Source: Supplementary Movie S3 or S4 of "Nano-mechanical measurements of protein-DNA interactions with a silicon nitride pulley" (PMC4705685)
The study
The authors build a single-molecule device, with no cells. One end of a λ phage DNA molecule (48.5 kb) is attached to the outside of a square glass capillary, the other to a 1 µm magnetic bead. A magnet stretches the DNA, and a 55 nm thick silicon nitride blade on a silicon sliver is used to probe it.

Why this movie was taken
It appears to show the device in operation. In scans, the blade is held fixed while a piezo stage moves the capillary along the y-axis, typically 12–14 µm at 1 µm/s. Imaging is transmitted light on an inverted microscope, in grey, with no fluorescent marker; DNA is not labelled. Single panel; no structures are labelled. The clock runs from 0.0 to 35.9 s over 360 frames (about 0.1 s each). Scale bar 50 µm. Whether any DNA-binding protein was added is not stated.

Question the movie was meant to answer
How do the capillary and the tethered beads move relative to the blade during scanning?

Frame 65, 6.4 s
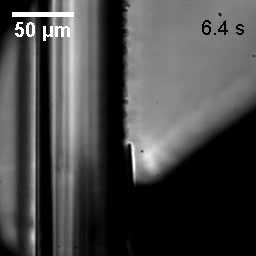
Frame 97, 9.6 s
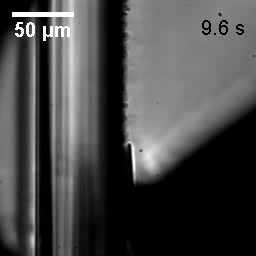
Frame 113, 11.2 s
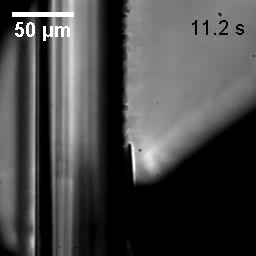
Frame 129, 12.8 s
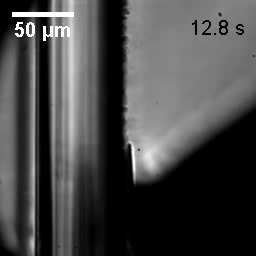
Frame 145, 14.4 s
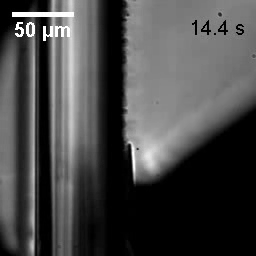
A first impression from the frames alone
The projected DNA length is not conserved with the visible wall-blade gap, so the anchor may lie at another depth or behind the visible edge. Seen (values from the notes, rounded to about 0.1 µm): the bead falls from 11.4 to 4.6 µm from the blade tip while the wall goes about 12 µm past the bead's farthest-out point. The bead lies about 13 µm from the glass on a path about 27 degrees from the wall's normal, which puts the visible gap near 3 µm. Inference: with a 3 µm gap, bead side plus wall side would grow from about 14.4 to about 17 µm and shrink again on return. Friction should not do this, because in and out paths match within about 0.1 µm. A constant-length strand fits the inward series (about 10.2, 9.3, 8.3, 7.3, 6.1, 5.0 µm) if the effective gap is about 7 µm. The straight-line contact geometry (2.3 µm of wall travel between stop and farthest-out point, 27 degree slant) gives an in-plane gap of about 4.5 µm. The mismatch suggests a tether slanted in depth, an anchor hidden behind the dark edge, or both. The fitted total (about 18 µm) also exceeds the 16.5 µm B-form contour, so the contact point or the scale may be off too. This weakens the earlier use of the length budget to infer a nearly straight strand and its tension. The small plateau drift (about 0.3 µm) alone would allow a smaller gap, so the fit is not decisive.

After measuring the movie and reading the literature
DNA pulley's visible gap does not fit motion
In one recorded scan of one DNA molecule pulled over a thin blade, the bead moves as if the glass were about 6-7 µm from the DNA's bending point although the gap looks only 3-4 µm wide; this is probably an error in locating parts in the image, but the cause was not tested.

Not tested, because the files do not allow it: where the DNA truly touches the blade, where the wall face is, and the bead's depth. What follows is a measured mismatch with an inferred cause, in one scan of one bead.

A λ DNA hangs from a glass wall, bends over a blade and ends in a magnetic bead. If it slides freely at fixed force, length added on the wall side must leave the bead side. The first reader found that this fails with the gap the eye sees.

Tracking confirms it. With a 3 µm gap the strand would seem to grow from 14.7 to 17.2 µm between frames 51 and 178; with 6.5 µm it stays constant. Both sweeps of the scan give about 6.4-6.9 µm, and a 3.1 µm gap is rejected. Wall speed was measured in both files and checked with an imposed shift. The gap is not a single clean number: subsets range to 8 µm, and the travel from contact to the farthest-out point gives only about 4.3-5.8 µm (frames). The second file, File011, is the same scan enlarged, so there is no independent repeat.

The reader's causes are only partly supported. Depth slant, in the paper's frictionless geometry, shortens the projected total and does not widen the in-plane gap. An anchor hidden behind the edge needs 17.9 µm of DNA, above the 16.2 µm contour. A normal length returns only if the contact lies 3-4 µm toward the bead from the visible tip, and then the wall falls on its visible edge. The reader did mention a wrong contact or scale, and that is the better-supported branch. Against it, no edge is visible at that place, and the authors put their origin near the imaged tip. Friction is unlikely, since in and out paths differ by at most about 0.15 µm.

The paper already uses the constant-length equation, fits the total length freely and warns about depth. Its Fig. 3 curve, digitised by hand, gives a 3.0 µm gap and 14.4 µm total, although its inset matches bead positions in this movie. The curve and movie differ in travel and drop, so another scan or different processing is possible; I cannot tell which.

Conclusion: a real mismatch in one recording, most likely from misplaced reference points, with a substantial unexplained share. It shows no new DNA behaviour. A focus stack or stained DNA would decide.

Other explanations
1. Anchor hidden behind the visible edge, contact at the tip (reader). Fits the motion, but 17.9 µm of DNA is needed against a 16.2 µm contour. About 0.1 alone.

2. Tether slanted in depth (reader). In the paper's frictionless Fig. S9 geometry, slant scales the projected total down and leaves the in-plane gap unchanged (my derivation). It works only if the contact is pinned in depth or the blade tilts. For: a slope factor below 1 fits slightly better, and bead rings weaken reversibly near the blade. Against: the gap stays above 5 µm, and blade diffraction can also change rings. About 0.12.

3. Movie processing, scale or timing. A common scale error cannot change the gap ratio; wall and free bead agree on speed. But the Fig. 3 curve gives a 3.0 µm gap although its inset seems to come from this recording, so a processing difference is not excluded. About 0.15.

4. Friction or changing tension: would leave a consistent in/out loop; only about 0.15 µm with changing sign is seen. The fitted gap does differ between sweeps (6.4 and 6.9 µm). About 0.03.

5. Not identified. About 0.15.

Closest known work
PMC4705685 (source, opened): same device and same constant-length equation, with the depth caveat; differs in that its Fig. 3 curve gives 3.0 µm and this movie 6-7 µm, and no visible-gap check is made. PMC3411724 (opened): off-centre DNA attachment on a magnetic bead makes bead position differ from true DNA end-to-end distance; same kind of geometric bias, but bounded by bead radius (0.5 µm here), too small for this mismatch. PMC4180755 (not opened): position bias from skewed fluctuations. What is left as new: only the visible-versus-fitted gap mismatch in this one scan. Few searches were run.

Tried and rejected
A 3.1 µm gap with no tilt: rms 1.12 px with slope 1, 0.43 px with slope free at 0.71. The authors' drawn 4.2 µm gap at tracked speed: rms 0.78 px, or 0.33 px with slope 0.78; at a free speed of 0.197 px/frame it fits at 0.217 px, but tracking excludes that speed. A 15 µm scan in 18 s at 0.4 µm/px (0.208 px/frame) fits as well as the tracked speed (rms 0.18-0.195, gap 4.8-5.1 µm) but is 10% below tracking. My first close-up registration was stuck at vx = 0 and was replaced. My first report favoured a blurred wall edge as a co-equal cause; a check shows a normal DNA length puts the wall back at the visible edge, so the wall part is demoted.

